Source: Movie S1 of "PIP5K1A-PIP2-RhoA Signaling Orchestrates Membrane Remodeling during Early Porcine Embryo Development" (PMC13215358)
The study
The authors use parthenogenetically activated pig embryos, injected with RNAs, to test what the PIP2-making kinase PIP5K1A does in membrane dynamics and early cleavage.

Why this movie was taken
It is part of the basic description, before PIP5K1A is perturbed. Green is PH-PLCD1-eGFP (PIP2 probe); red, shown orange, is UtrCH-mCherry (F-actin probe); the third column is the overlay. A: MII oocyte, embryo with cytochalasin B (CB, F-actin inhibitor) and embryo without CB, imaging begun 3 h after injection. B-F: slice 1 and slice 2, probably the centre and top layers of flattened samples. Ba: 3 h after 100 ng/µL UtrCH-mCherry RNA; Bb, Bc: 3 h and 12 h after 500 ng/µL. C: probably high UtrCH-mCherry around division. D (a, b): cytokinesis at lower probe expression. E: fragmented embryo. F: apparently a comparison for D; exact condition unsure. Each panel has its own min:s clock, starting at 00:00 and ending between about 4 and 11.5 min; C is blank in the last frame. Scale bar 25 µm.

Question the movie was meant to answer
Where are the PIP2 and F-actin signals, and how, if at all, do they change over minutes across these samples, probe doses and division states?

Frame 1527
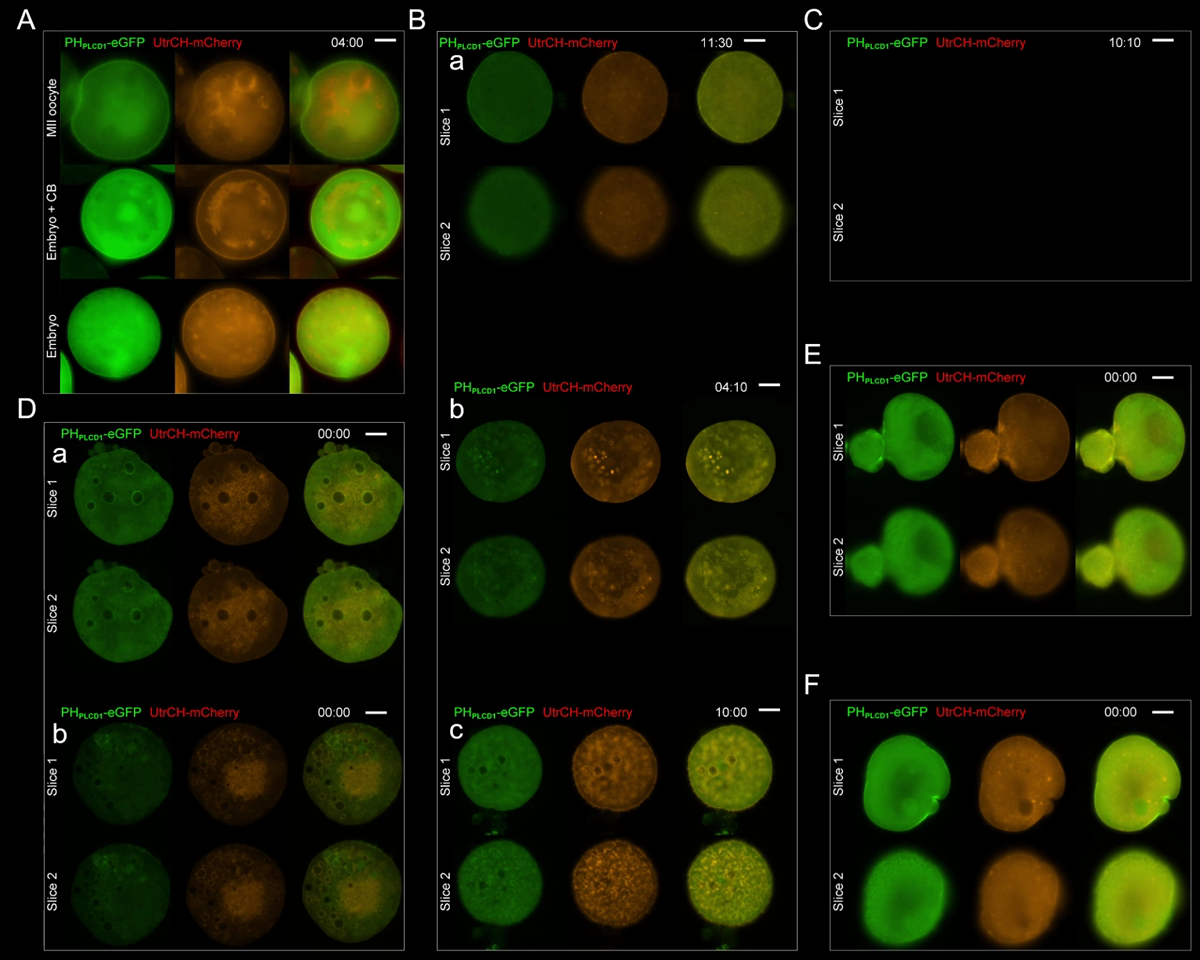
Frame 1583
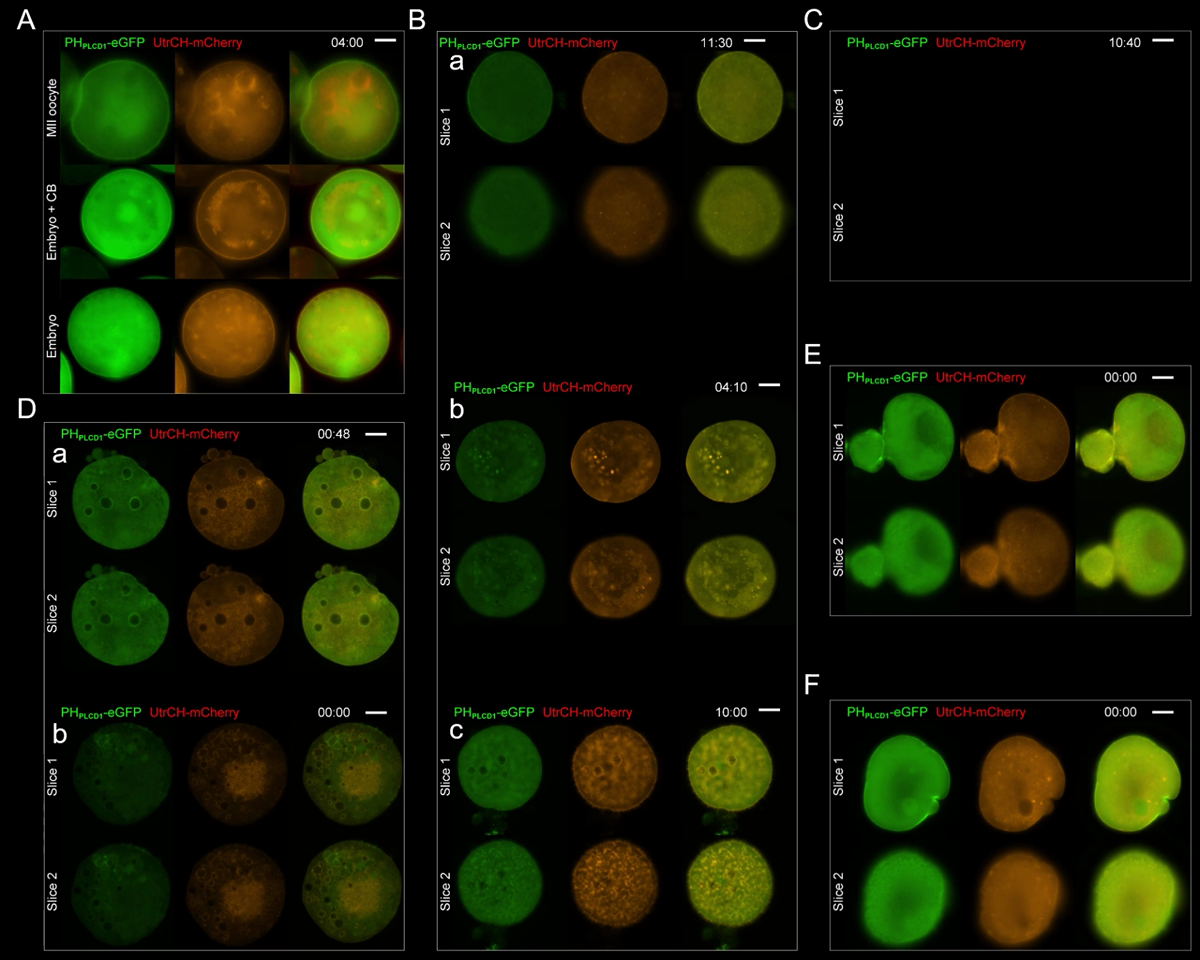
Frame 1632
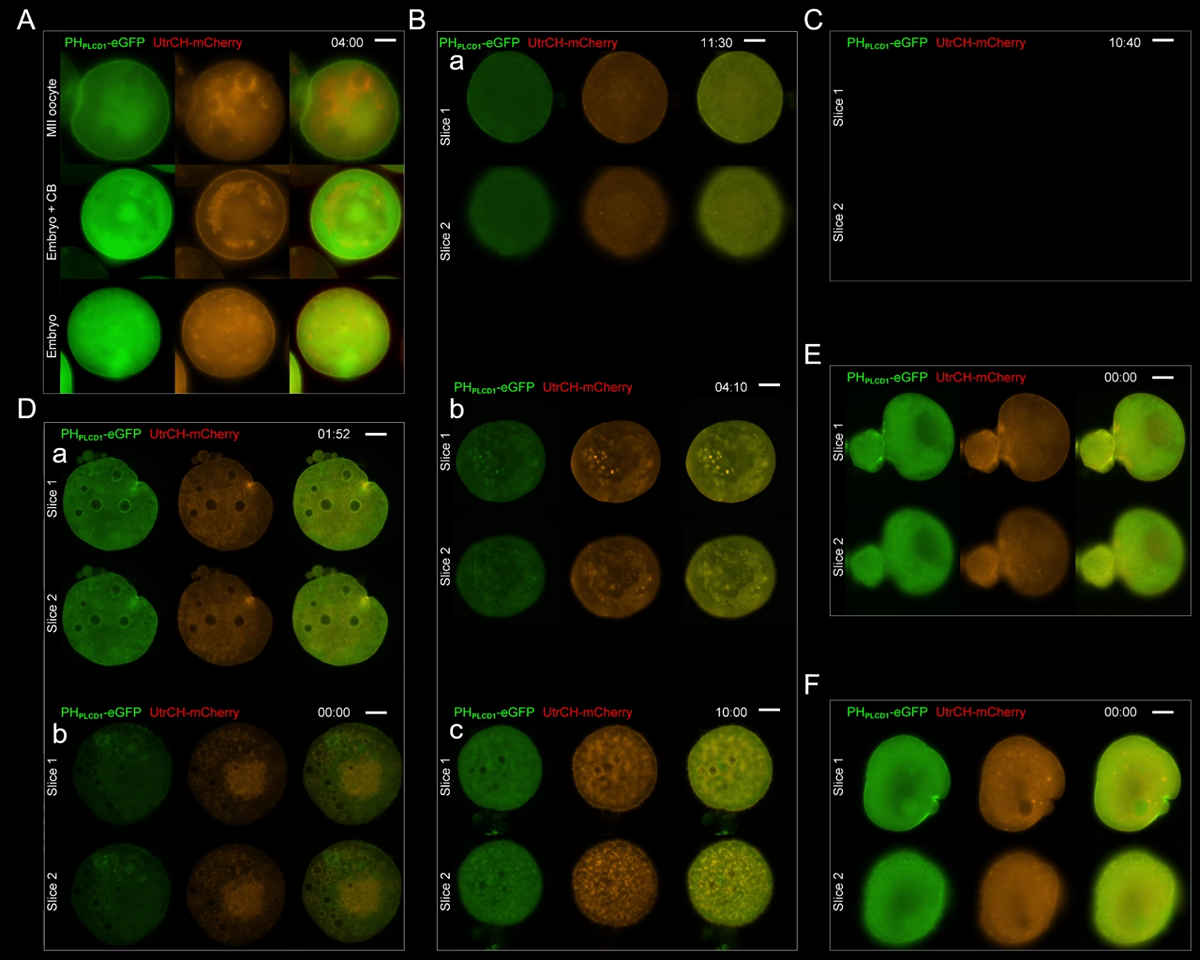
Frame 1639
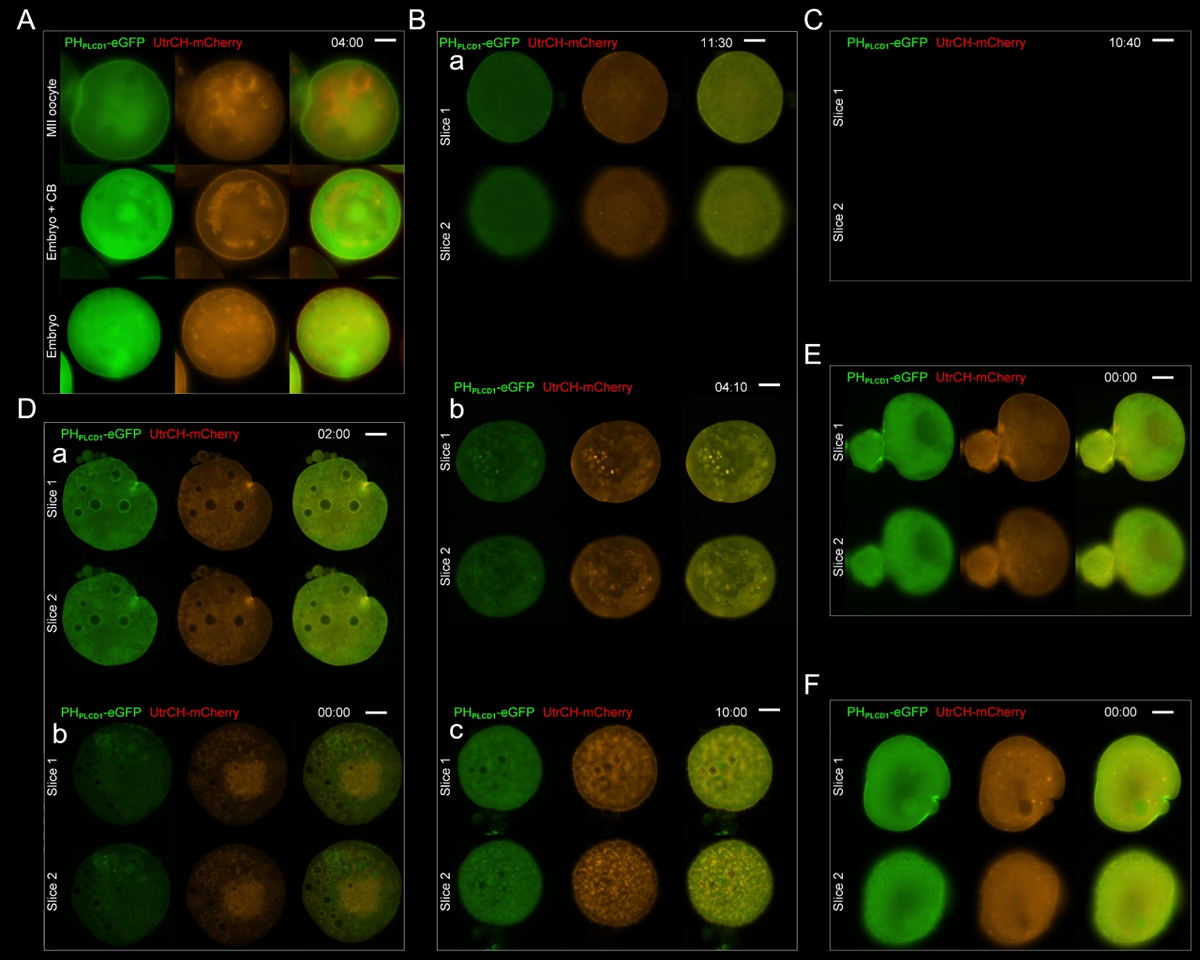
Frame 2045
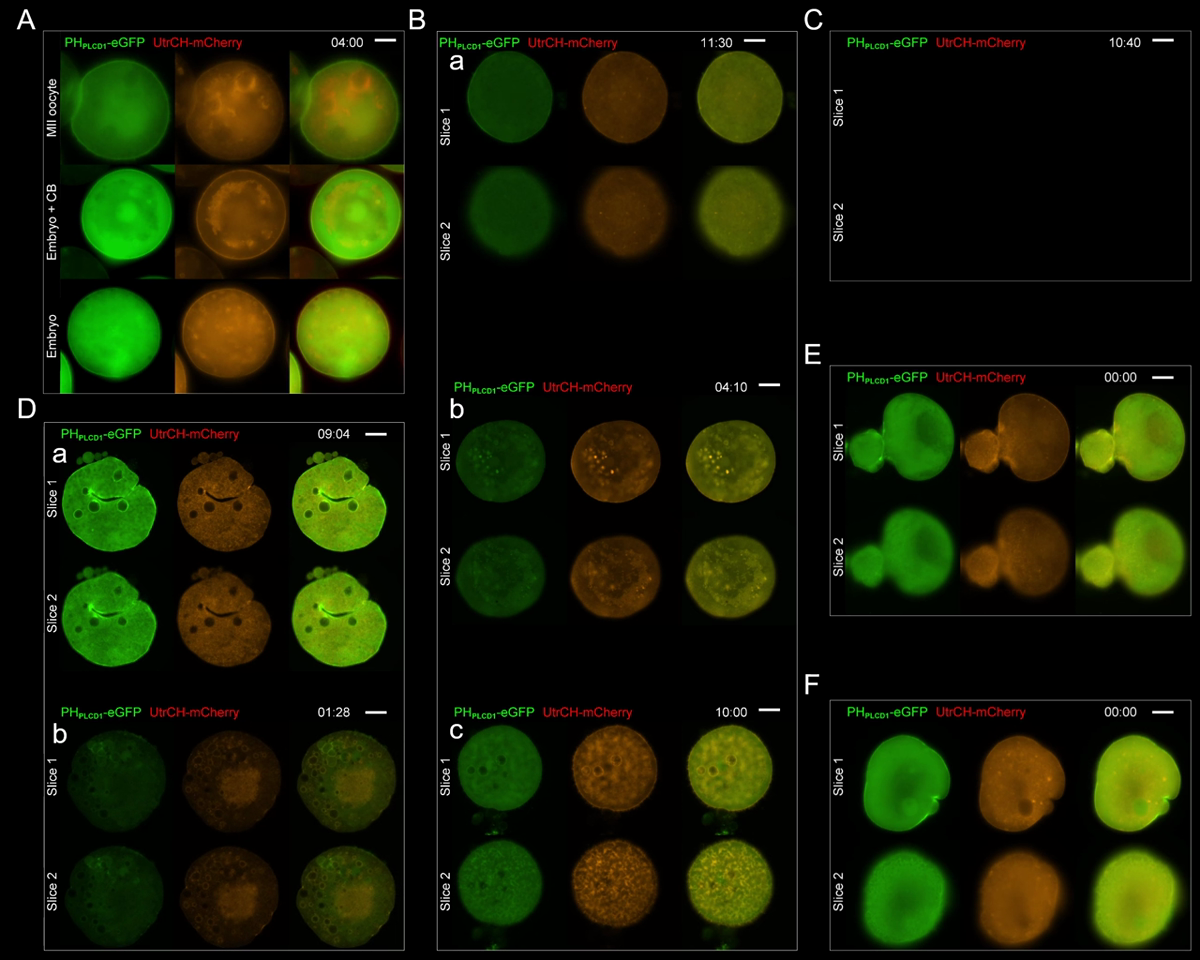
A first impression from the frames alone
The PIP2-lined cleft keeps advancing while F-actin appears in separate stages and fades. Seen: a UtrCH focus marks the cleft tip at 01:52 and weakens by about 03:12. UtrCH then forms a band along the outer cleft (about 04:00 to 05:00), breaks into spots, and a diffuse patch of both probes appears ahead of the tip before it fades. PH-PLCD1 lines the cleft throughout, and the tip advances by roughly 50 µm. Known: in other cells PIP2 helps anchor the contractile ring, which normally travels with the furrow tip. Inference: ingression here may start by contraction and continue partly by membrane addition, or by pulses of actin assembly. Two apposed membranes also raise PH-PLCD1, so local PIP2 enrichment is not established.

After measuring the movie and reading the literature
Actin band lights up behind an advancing cleft
In one of two measurable clefts in flattened pig embryos, a bright actin band switched on within about 8 seconds behind the advancing tip, stayed in place and faded over about four minutes, while a weaker actin signal mostly stayed with the tip.

The tests that would settle this (z-stacks, myosin, a neutral membrane marker, more embryos) cannot be run on these movies. The account below rests on one embryo, D(a), and one partial comparison, D(b).

In D(a) a flattened, parthenogenetically activated pig embryo is cut from one side. The first reader proposed that the PIP2-lined cleft advances while F-actin comes and goes, perhaps by membrane addition or actin pulses. Kymographs of both probes in both slices, normalised to cytoplasm, confirm much of the description. The tip travels 68-69 µm, at about 15 µm/min until 5:20 and 8 µm/min afterwards. A UtrCH focus marks the tip at 2:00 and dims by about 3:06. Between 3:21 and 3:29 a bright spot appears slightly behind the tip and spreads into a band. The band reaches 3.7 times cytoplasm, stays in place while the tip moves on, splits into spots and has largely faded by 8:20. Free-membrane UtrCH barely changes.

The reader's inference is not supported, though not fully excluded. The patch ahead of the tip is a weak ridge that travels with it. In 40 of 40 frames per slice, 3 to 8 min, tip UtrCH is above that of the same place before the tip arrived. But only 28 of 40 exceed the null taken from cytoplasm; the other 12, about 4:20 to 6:00, do not. D(b) also carries UtrCH at its tip, making 2 of 2 clefts, but has no bright band: 1 of 2.

The band is not simply two membranes counted twice, because UtrCH falls far more than PH-PLCD1 at the same place. Between band and tip, a space dark in both channels opens at about 4:06-4:21, lined by PH-PLCD1. That it is fluid, and that the band keeps the outer cleft closed, are guesses.

The paper already describes the astral tip, UtrCH-poor fibres and unexplained loss of colocalisation in cytokinesis, and its fixed 2-cell embryos show UtrCH at the contact membrane, so wall F-actin is itself expected. It does not report the stationary band, its timing or the gap in the text and figures opened. Movie S2 shows no cleft; S3-S5 lack an F-actin probe. I found no match for the band in a limited search; related unilateral furrows and furrow-to-interface transfer are known. Because UtrCH itself can induce fibres and the embryo is squeezed, this is a modest lead.

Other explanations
1. Contraction starts the cleft, then actin-poor membrane addition continues it (first reader). For: speed halves after 5:20; a UtrCH-poor PH-lined gap forms; tip UtrCH is within the null for about 1.5 min. Against: the fast phase includes much of that weak window; tip UtrCH rises again to 2.2x at 7:12-7:34 while the tip moves. No membrane-addition test available. About 0.15.

2. Actin pulses, or one ring dissolving and reforming. For: tip dims at 3:06, band appears at 3:29, tip brightens again after 6:00. Against: band appears behind the tip and does not travel. About 0.2, overlapping with the main account.

3. Geometry or focus: a ring portion tilting into the plane. For: one-step onset, near-identical slices, deforming squeezed embryo. Against: free membrane unchanged, nearby vacuole not lost at onset (a check images), most of the fade precedes the 7:10 blur. Not testable without z-stacks. About 0.2.

4. Apposed membranes doubling both probes. Against for the band: UtrCH/PH ratio changes about two-fold at one place; <0.1. Still open for PH enrichment.

5. Probe or squeezing artefact. For: the paper says excess UtrCH makes fibres and disrupts cytokinesis; Fig 6D reports more bubbles with Utrophin-mCherry; band absent in D(b). Not excluded; about 0.25, overlapping.

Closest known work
Nearest: PMC13215358, the source (opened): same movie; reports the astral tip, UtrCH-poor fibres, lost colocalisation, and static UtrCH at 2-cell contacts. New here: the tip and band measured apart, the onset within one ~8 s step, the stationary fade, the gap.
PMC12916326 (opened, passages): unilateral cytokinesis in yolk-anchored embryos by an actin band stabilised by interphase cytoplasm. Same: one-sided cleavage of a large cell. Differs: no second F-actin band behind the tip in the passages read, no PIP2.
PMC7349700 (opened, passages): unilateral furrows in multinucleate Dictyostelium with myosin II and cortexillin; F-actin only faint in the furrow of mononucleate cells. Same: ingression with weak furrow F-actin. Differs: no trailing band in passages read.
PMC3089780 (opened, passages): in mouse zygotes a raft lipid gathers in the furrow, moves to the interface, then disperses; cross-linking it gathers F-actin at interfaces. Same: transient furrow-to-interface enrichment. Differs: lipid, hours not minutes.
PMC3758542, PMC12013513 (abstracts only): syndapin with PIP2 at the Drosophila furrow; anillin in C. elegans unilateral furrowing.

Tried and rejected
First automatic tip tracker lost the tip at about 3:50 and fixed on the outer cleft; replaced by a kymograph-guided tracker, which is therefore partly hand-guided. D(b) values after about frame 2269 rejected because the cleft meets the UtrCH-rich central mass and UtrCH ahead equals or exceeds the tip. Assigning the band to one membrane abandoned: channel offset is comparable to the separation. S3C(b) as membrane control: PH-PLCD1 lines the furrow with little visible PH-PLEKHA3, but Fig S3 plots PH-PLEKHA3 as raised there too, and it is not a general membrane marker. Panel E: fragments and drifts out of crop, no comparable cleft.

